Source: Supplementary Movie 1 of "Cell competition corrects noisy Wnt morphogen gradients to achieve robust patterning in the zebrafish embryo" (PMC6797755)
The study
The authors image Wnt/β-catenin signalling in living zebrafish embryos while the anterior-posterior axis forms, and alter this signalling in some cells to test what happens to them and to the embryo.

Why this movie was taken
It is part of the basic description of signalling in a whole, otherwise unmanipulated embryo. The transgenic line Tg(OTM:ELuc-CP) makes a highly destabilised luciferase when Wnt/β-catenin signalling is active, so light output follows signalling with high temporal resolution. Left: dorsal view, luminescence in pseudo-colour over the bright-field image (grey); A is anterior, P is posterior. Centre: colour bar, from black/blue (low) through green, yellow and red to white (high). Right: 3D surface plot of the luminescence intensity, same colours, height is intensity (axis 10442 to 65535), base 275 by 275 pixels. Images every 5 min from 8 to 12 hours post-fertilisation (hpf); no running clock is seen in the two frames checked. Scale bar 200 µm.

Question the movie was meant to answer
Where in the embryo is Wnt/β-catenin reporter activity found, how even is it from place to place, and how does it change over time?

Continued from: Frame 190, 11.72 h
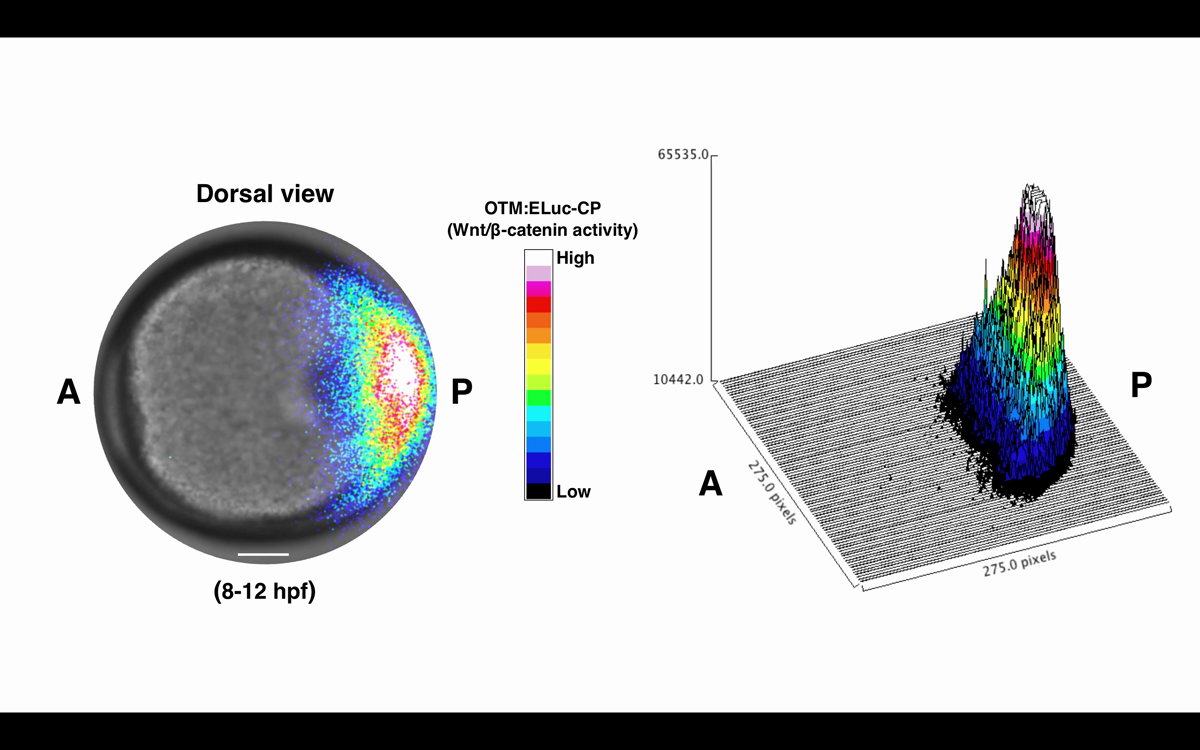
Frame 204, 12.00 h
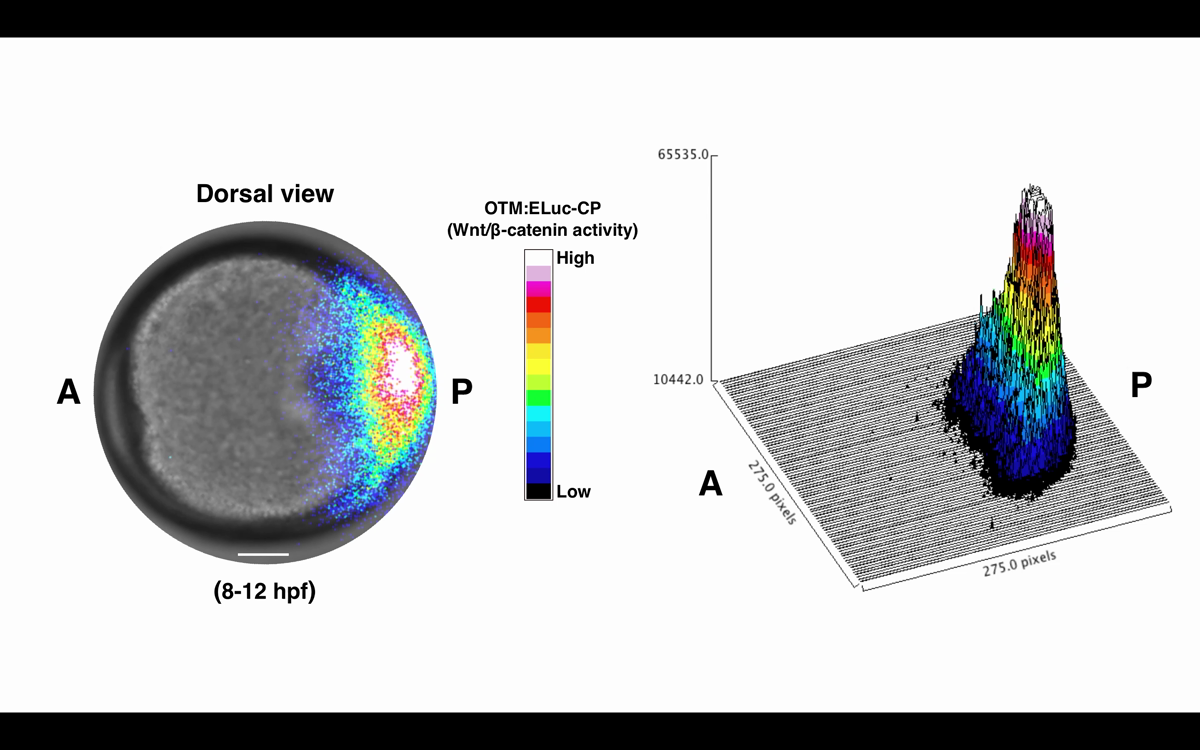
Wnt/β-catenin output in the tailbud is now holding or slipping slightly rather than climbing, with no change in its overall pattern. The clipped core could hide a further rise, but the unclipped flank shoulders fall by roughly 7% and the saturated patch shrinks by about a tenth over the last few exposures, while the anterior slope stays nearly level. The fall is small and could come from slight tilt or fading light production as well as from weaker signalling. Since the luciferase is short-lived, nearly steady light implies that continued TCF-driven transcription is roughly balancing enzyme loss. The lone shoulder spike is lower in the next exposure and then gone, which supports noise.

The anterior limit stays put, and cells toward the head remain near threshold. Over these four hours, activity has gone from weak marginal clusters to a steep, posterior-high gradient centred on the tailbud. It looks fairly smooth across the tissue. Most fine bright points are replaced by others within about 10-15 min, so they are probably mainly photon noise rather than lasting differences between cells. Overlapping and moving cells still mean this movie cannot exclude individual cells that deviate from their neighbours.

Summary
During zebrafish gastrulation, marginal cells send posteriorising Wnt signals; receiving cells stabilise β-catenin, which drives TCF targets. Here TCF sites drive a short-lived luciferase, so sustained light implies recent transcription. Around 8-8.4 h, the blastoderm is still spreading over the yolk and reporter output is barely detectable, with weak clusters near both lateral margins. These clusters strengthen by about 9 h, one flank becoming about twice as strong as the other, and activity fills in across the dorsal margin mostly between 9.5 and 10 h. By 10.03 h, a continuous band marks the closing margin, with one flank still stronger. The last visible yolk is covered by about 10.4 h. The responding tissue then forms a peak near the midline in the presumptive tailbud, reaching the top of the scale by 11.12 h. The peak broadens until about 11.5 h, then output levels and slips slightly by 12 h, although clipping hides its core. Cells toward the head stay near threshold. Renewed transcription and crowding of responding cells probably both contribute to the rise. The first image is held, so times read from the labels probably run up to 20-25 min late in the first half; the order of events is unaffected.

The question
The movie answers location and timing clearly, but evenness only partly. Reporter activity is posterior: weak and lateral at 8.40 h, a margin-wide band at 10.03 h, and a steep gradient peaking in the tailbud region at 11.12 and 12.00 h. At the peak, activity rises through the whole displayed scale and clips, then stops growing by about 11.5 h, at least outside the clipped core. At tissue scale the slope is fairly orderly. The flanks are unequal, but the stronger side at 10.03 h is the weaker one after 11 h, which suggests tilt or turning more than a fixed bias. At fine scale, bright and dim points intermingle throughout, as both the overlay and the jagged surface plot show. Most of these points do not last beyond about 10-15 min, and the one lasting lone spot near the head never moves with the tissue, so it is probably a detector fault. Photon noise therefore probably explains much of the fine unevenness, but overlapping cells and the lack of cell tracking prevent ruling out real differences between neighbours.

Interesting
First, the anterior limit of detectable activity at the midline moves headward until about 10.6 h, then barely moves to 12.00 h while posterior output climbs and levels. Antagonists or limited Wnt spread might fix the boundary. I am fairly confident of the pattern, but not of the cause. Profiles from several embryos, with and without Dkk1 or Sfrp function, would test it.

Second, the flanks become detectable well before the dorsal midline, which fills in mostly at 9.5-10 h and then overtakes them. This could mean delayed dorsal responsiveness or relief from local inhibition. I am fairly confident of the order; tissue thickness and tilt could exaggerate it. Light-sheet imaging of a nuclear reporter, alongside Wnt ligand and antagonist expression, would separate these.

Third, output keeps rising after the yolk is covered, then reaches a plateau. Positive feedback in tailbud progenitors followed by balanced synthesis and loss could explain this. I am confident of the rise, less so of the mechanism. Unclipped imaging normalised to cell number, with timed Wnt inhibition or loss of Brachyury-family factors, would test it.

